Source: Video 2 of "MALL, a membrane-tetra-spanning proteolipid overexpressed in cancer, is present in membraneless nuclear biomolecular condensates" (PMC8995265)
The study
MALL is a small proteolipid that spans the membrane four times. The authors examine where it is found in cultured human cells, using a new antibody and several MALL-GFP fusions, and what an excess of it does.

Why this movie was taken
It belongs to the tests of GFP-tagged MALL chimeras in live cells. The cell expresses MALL LOOP1-GFP (green), with GFP inserted into the first loop of MALL, at a high level. The cells are most likely A431 epidermoid carcinoma cells, used for the other chimeras; the text does not name them for this movie. Left: an overview with the nucleus as the large dark area. Right: an enlarged region, labelled 'Nucleus' and 'Cytoplasm'. The white arrowhead marks a structure the authors follow. The printed clock runs from 0 to 9 min over 10 frames, about 1 min apart. Scale bar probably 10 µm (from the matching figure).

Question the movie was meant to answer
Where is the MALL LOOP1-GFP signal in a highly expressing cell, and how do the labelled structures near the nuclear boundary behave over time?

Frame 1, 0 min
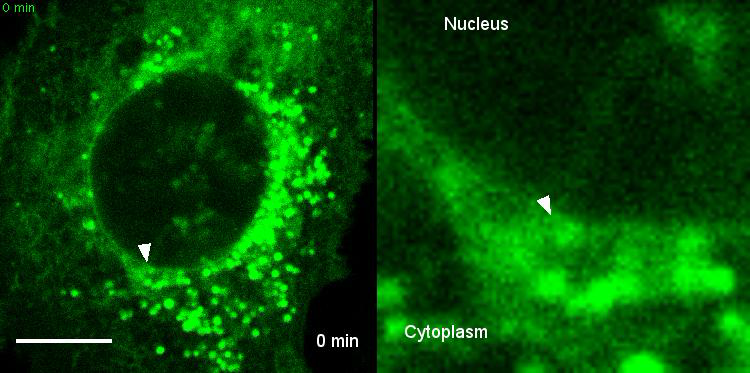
MALL is a four-pass membrane proteolipid of the MAL family, whose members are known from other work to partition into cholesterol-rich membranes and to circulate between the Golgi, endosomes and the cell surface. Such a protein is made in the endoplasmic reticulum (ER), which is continuous with the outer nuclear membrane, and normally leaves in vesicles. Here the cell makes excess MALL with GFP in its first loop, and the experiment asks where the surplus goes and whether material at the nuclear boundary moves.

At the start, most of the fusion protein sits in round, roughly micrometre-sized cytoplasmic bodies crowded along one side of the nucleus. These are probably endosomes, lysosomes or overexpression-induced vesicles, though GFP alone cannot identify them. A weaker, partly reticular cytoplasmic haze and a thin nuclear rim suggest that some protein is in the ER and nuclear envelope. The nucleoplasm is mostly dark but holds several faint, irregular patches, which could be true intranuclear accumulations, envelope folds, or out-of-focus cytoplasm above or below. The arrowed focus lies at the inner edge of the perinuclear band and still merges with it, so one frame cannot say which side of the envelope it occupies.

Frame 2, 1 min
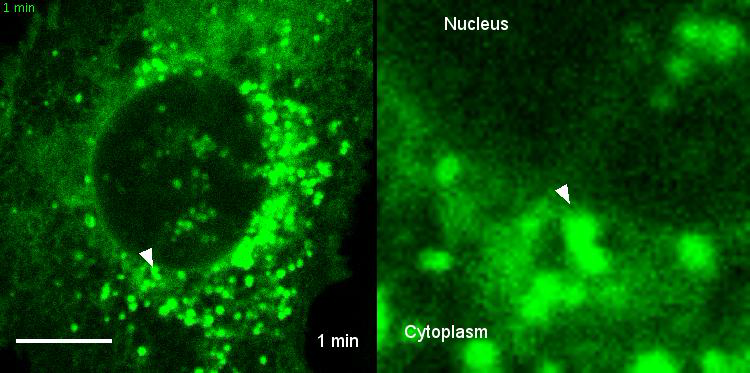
The MALL-rich bodies behave as separate, mobile objects: within a minute the group beside the nucleus has rearranged, and material that looked merged now resolves into individual bodies. The arrowed focus, previously a faint bump on the perinuclear band, is now a strong two-lobed body with one end against the nuclear boundary. It could be two bodies touching, two fusing, or one being stretched. Micrometre-scale shifts in a minute fit either motor-driven vesicles or passive jostling, and droplet-like protein-lipid condensates should be added to the candidates. One-minute sampling cannot even guarantee that this is the same body.

Within the nuclear outline, the earlier patches now appear as small round puncta, dimmer than most cytoplasmic bodies. This argues against plain out-of-focus haze, but bodies in envelope infoldings remain possible. Because detail sharpened across the cell, a slight focus change probably contributes, so the brightening need not mean new MALL. No crossing of the envelope is visible.

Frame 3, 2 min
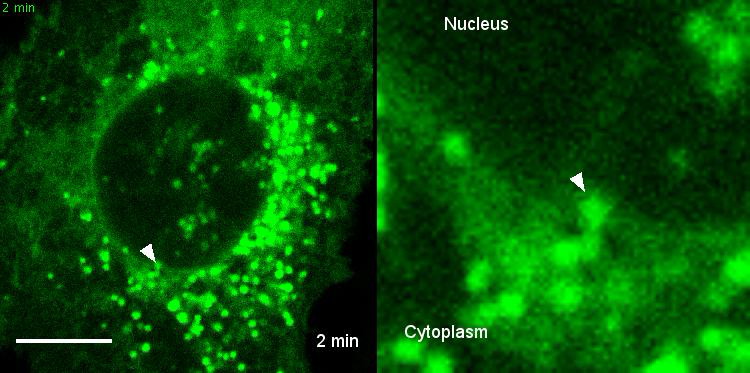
The arrowed MALL structure has changed shape at the nuclear edge. The thick two-lobed body is now a smaller head on a narrow neck that leads back to a brighter body in the cytoplasm. Puncta within the nuclear outline keep their brightness from the previous minute, so the focal plane is probably unchanged and the reshaping real. The head juts slightly past the perinuclear haze. It could be a droplet or membrane body being drawn out, two bodies separating, or one pressing into a dent in the envelope. The neck is near the resolution limit, so continuity is not proven, and neither is crossing of the envelope.

Cytoplasmic bodies have reshuffled again, whereas the puncta within the nuclear outline largely keep their pattern. They are probably more confined, in nucleoplasm or envelope infoldings. One small punctum, barely visible a minute ago, lies alone in dark nucleoplasm about 2.4 µm from the arrowed head, so isolated MALL bodies already exist in this part of the nucleus. On the crowded side, several bodies also lie inside the nuclear outline, perhaps in dents or overlapping it in depth.

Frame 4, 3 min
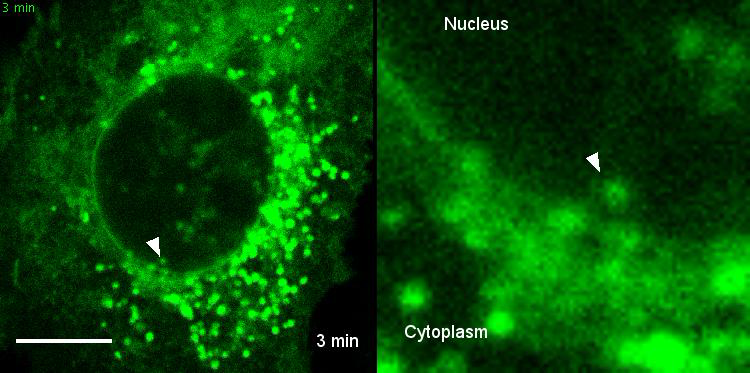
A small MALL body now appears detached where the arrowed head was: the neck is gone, and the body sits in dark nucleoplasm with a narrow dark gap between it and the perinuclear haze. If it is the same head, it moved about 0.7 µm inward as its tether broke, retracted or thinned below detection.

The focal plane changed in the same minute, which weakens the case for seeing a separation. Puncta throughout the nucleus lose nearly half their signal while keeping roughly their places, and the bodies that lay inside the outline on the crowded side disappear, leaving a smooth edge. A neck could likewise have left the plane without breaking, and the arrowed body's dimming need not mean lost MALL. The lone intranuclear punctum seen at 2 min has also vanished. It lay more than 1.5 µm from the body now marked, so the head is the nearer match, but identity is not certain.

Entry into the nucleus is unproven, since a deep envelope pocket or a connection out of the plane would look the same. Cytoplasmic bodies keep reshuffling.

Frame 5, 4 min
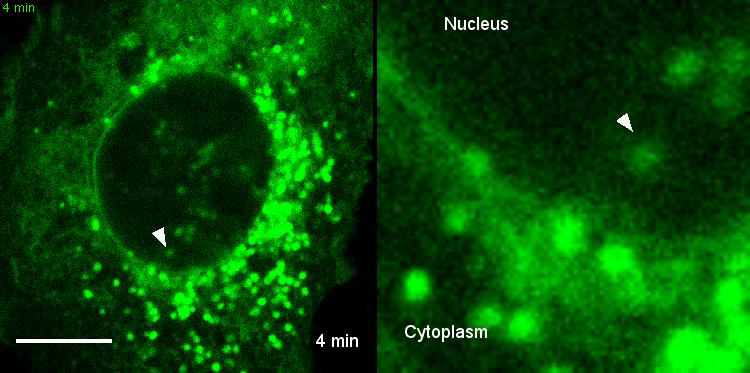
The arrowed MALL body has moved deeper inside the nuclear outline. If it is the same body, it has gone about another micrometre inward in a minute and lies well over a micrometre from the perinuclear band, with dark nucleoplasm between and no visible tether. The nuclear rim and other puncta have shifted only about 0.2 µm, so the nucleus did not simply slide past it, and the plane is much the same as a minute ago. That weakens the idea of a shallow dent, though an invagination reaching in from above or below still fits. The step is large for a nuclear body: in other cells, protein bodies inside the nucleus averaged at most about 0.2 µm per minute, with occasional jumps between chromatin corrals, and cytoplasmic ones about three times that (PMC535927). A jump through open chromatin, movement within a cytoplasm-filled pocket, or a mistaken identity could each explain it; two steps cannot establish directed transport.

The body is somewhat fainter and more diffuse while several cytoplasmic bodies are sharper, so general bleaching is unlikely: it may be leaving the focal plane or losing MALL. Bright bodies have also reached the cytoplasmic edge of the boundary nearby, without visibly crossing.

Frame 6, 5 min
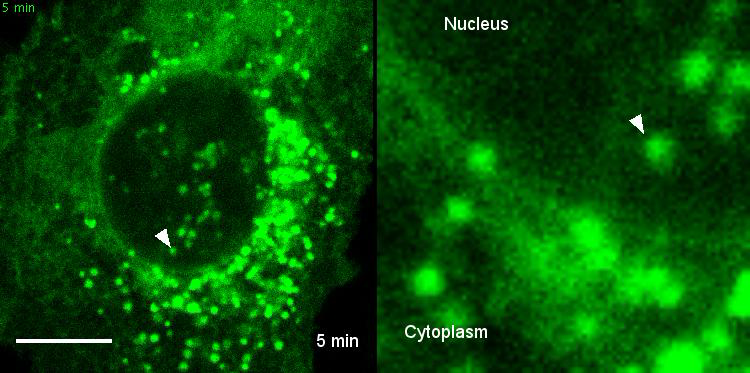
The arrowed MALL body stays inside the nuclear outline and its inward run has nearly stopped. It shifts by only about 0.4 µm, and neighbouring intranuclear puncta and the nuclear rim move a similar way, so much of this is drift of the nucleus or cell. Relative to those puncta it moves perhaps 0.3 µm, which fits a body now confined by chromatin or held in an envelope pocket, and gives no support to sustained directed transport.

The body is bright and compact again, and the other intranuclear puncta sharpen with it. That corrects the loss of MALL considered at 4 min: the dimming was probably focus. The nuclear rim is meanwhile blurrier and the outline slightly narrower, as if the plane had moved away from the nuclear equator. The puncta may therefore lie nearer the upper or lower envelope, so invaginations remain possible. Cytoplasmic bodies beside the boundary regroup into touching pairs; fusion is not shown, and none visibly crosses.

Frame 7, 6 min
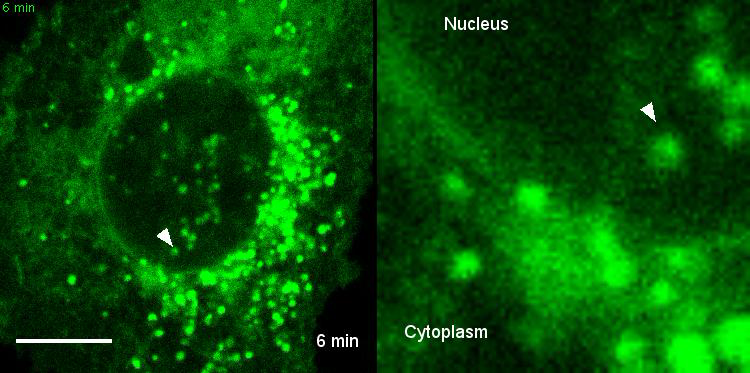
The arrowed MALL body now behaves like the other intranuclear puncta rather than like cytoplasmic bodies. It shifts only about 0.3 µm, and its nearest neighbours move by similar small amounts. Just outside the boundary, bodies have rearranged over roughly a micrometre, although one-minute sampling makes their identities uncertain. This contrast supports confinement, probably by chromatin or within an envelope pocket, after the larger inward steps at 3 and 4 min. The body remains round, nearly as bright as before and without a visible tether.

Nuclear background and puncta brightness match those at 5 min, so the plane has probably held still. The puncta could still lie near the upper or lower envelope, and deep invaginations are not excluded. The central puncta have spread apart, and with focus steady this is probably real local movement: loose clusters can rearrange even while the set as a whole stays put. A diffuse MALL patch by the boundary is slightly brighter, perhaps ER membrane or out-of-focus bodies; no new crossing is visible.

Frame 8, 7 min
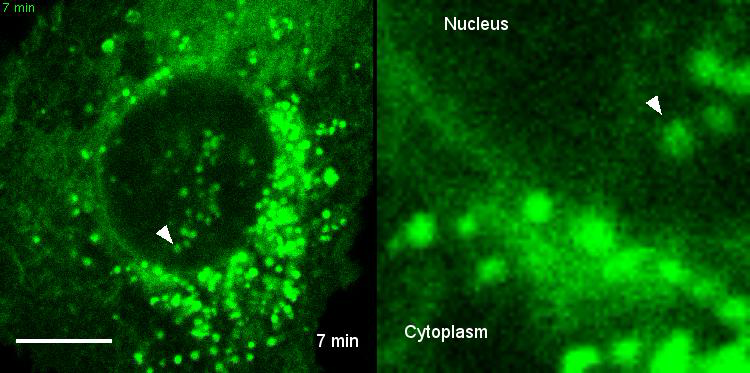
The arrowed MALL body is still confined inside the nuclear outline but jostles locally, as expected for a body among chromatin or in an envelope pocket. It shifts by roughly 0.3 to 0.4 µm, with no tether or return toward the cytoplasm. Its nearest intranuclear neighbour moves in a different direction, so the gap between their centres shrinks from about 1.6 to 1.1 µm. Whole-nucleus drift cannot explain that, so the two bodies are probably not locked to one rigid scaffold. Small passive motion is enough; contact or fusion is not shown. The arrowed body looks less regular but keeps nearly all its signal, so noise or slight movement in depth is enough to explain it.

Across the boundary, cytoplasmic bodies rearrange more: one keeps its place near the envelope while others appear nearby or shift by half a micrometre or more. The diffuse patch seen at 6 min has thinned into a band with discrete bodies, so it may partly have been unfocused bodies. No crossing is visible.

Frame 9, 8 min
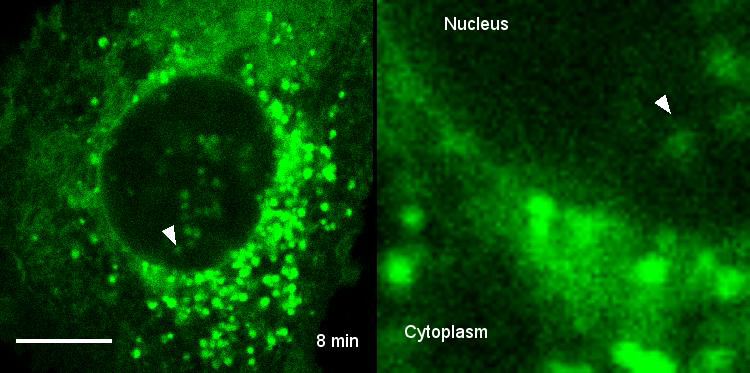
The arrowed MALL body has almost stopped, shifting less than 0.2 µm, and stays inside the nuclear outline with no visible tether or return to the cytoplasm. Its nearest intranuclear neighbour, now very faint and only tentatively matched, seems to have moved away again, widening the gap from about 1.1 to 1.4 µm. The approach at 7 min was therefore probably reversible jostling, not the start of fusion. This fits bodies caged loosely by chromatin, though an envelope pocket is still possible.

The arrowed body loses about half its signal, but puncta throughout the nucleus fade nearly as much while many cytoplasmic bodies stay bright. A shift out of focus, like the one at 3 min, explains this better than loss of MALL from one body.

Outside, most bodies have rearranged again. One at the envelope keeps its place for another minute and now looks elongated, perhaps because a second body touches it; it may be held there. The diffuse patch has returned where a discrete body lay, supporting unfocused bodies over newly accumulated ER signal. No new crossing is visible.

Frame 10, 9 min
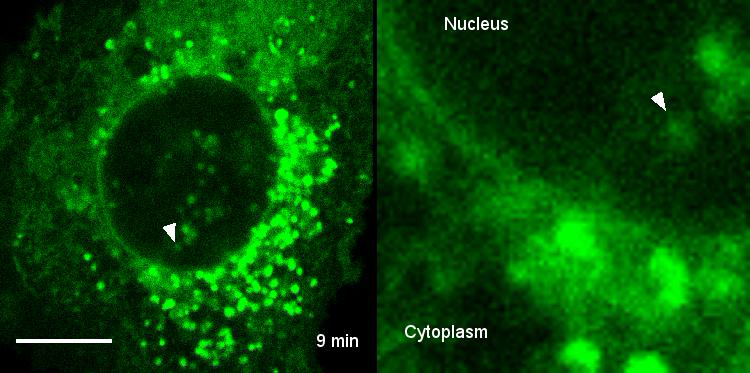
The arrowed MALL body ends the movie still inside the nuclear outline, confined and with no visible tether or return to the cytoplasm. It shifts about 0.3 µm, and neighbouring puncta move a similar way, so part of this is probably nuclear drift. It stays about as dim as at 8 min, while a neighbour nearly doubles in brightness. Since nuclear background is unchanged, that neighbour has probably moved in depth or come together with another punctum; nothing here shows the arrowed body losing MALL.

Outside, the elongated body at the envelope is gone from its place, and a larger bright one lies nearly a micrometre away. Whether it moved or was replaced, the idea that it was held at the envelope weakens. Two other bodies have also left their positions.

Overall, most MALL remains in mobile cytoplasmic bodies, with a smaller, more confined set within the nuclear outline. The sequence fits separation from the boundary and inward movement around 2 to 4 min, but the apparent separation coincided with a focal shift, and a single plane without an envelope marker cannot exclude an invagination.

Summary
The cell makes more MALL LOOP1-GFP than it can disperse. Most of the surplus collects in roughly micrometre-sized cytoplasmic bodies, crowded along one side of the nucleus. Weaker reticular and nuclear-rim signal suggests some protein in the ER and nuclear envelope. The bodies could be endosomes, lysosomes, overexpression-induced vesicles or protein-lipid condensates. They rearrange every minute, by motor transport or passive jostling.

A smaller, dimmer set lies within the nuclear outline from the start and moves less, as if caged by chromatin or held in envelope invaginations. These puncta dim and brighten together as the focal plane alternates between two levels (0, 3, 4, 8 and 9 min against 1, 2, 5, 6 and 7 min). The arrowed body begins merged with the perinuclear band (0 min), becomes two-lobed (1 min), then shows a head on a thin neck (2 min), a reshaping in steady focus. By 3 min, after a focal shift, the neck is gone, and by 5 min the body marked lies about 2 µm inward. It then moves only 0.2 to 0.4 µm per minute beside other puncta. Its fading at 8 min is mostly focus. The sequence fits separation, inward movement and confinement.

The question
Partly answered. MALL LOOP1-GFP is mainly in cytoplasmic bodies, with weaker reticular and rim signal and puncta within the nuclear outline; this is clear throughout. A body at the boundary appears to be drawn out (1–2 min), separate (3 min), move inward (3–5 min) and remain inside (5–9 min), provided it is the same body in each frame. This is compatible with passage from the perinuclear cytoplasm or envelope into the nucleus but does not prove it. The critical step, 2 to 3 min, coincides with a focal shift that also removes other bodies from inside the outline, and a lone punctum already lay in that part of the nucleus at 2 min. One plane per minute, without an envelope marker, cannot exclude a deep invagination; late endosomes do enter envelope invaginations in other cells (PMC5362417). No frame resolves the envelope being crossed, and the bodies' chemical nature is unresolved.

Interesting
1. Intranuclear puncta are present at 0 min, lie in loose clusters, and can move relative to one another, even in steady focus (5–7 min). They may be condensates between chromatin domains, perhaps related to PML bodies; the paper's three-dimensional movie of another cell shows spots, probably MALL, within the DNA-stained volume. Lower mobility than outside is fairly sure; identity is a guess. Test with z-stacks, lamin, DNA and PML markers, and electron microscopy.

2. The arrowed body seems joined by a neck to a cytoplasmic body before separating (2–3 min). This could be droplet fission, membrane scission, two touching bodies parting, or a neck leaving the focal plane. Nuclear lipid droplets in liver cells arise in inner-membrane infoldings and emerge as that membrane disintegrates (PMC6349838), so release from the envelope is another guess. Confidence is low. Test with fast three-dimensional imaging, a lamin marker, FRAP (fluorescence recovery after bleaching), and correlative electron tomography.

3. Cytoplasmic bodies stay crowded on one side of the nucleus although individuals reshuffle. The crowding is clear; its cause is not. Microtubules may gather them near the centrosome and Golgi, or space there may trap them. Test with centrosome, Golgi and endosome markers, then nocodazole or dynein inhibition.

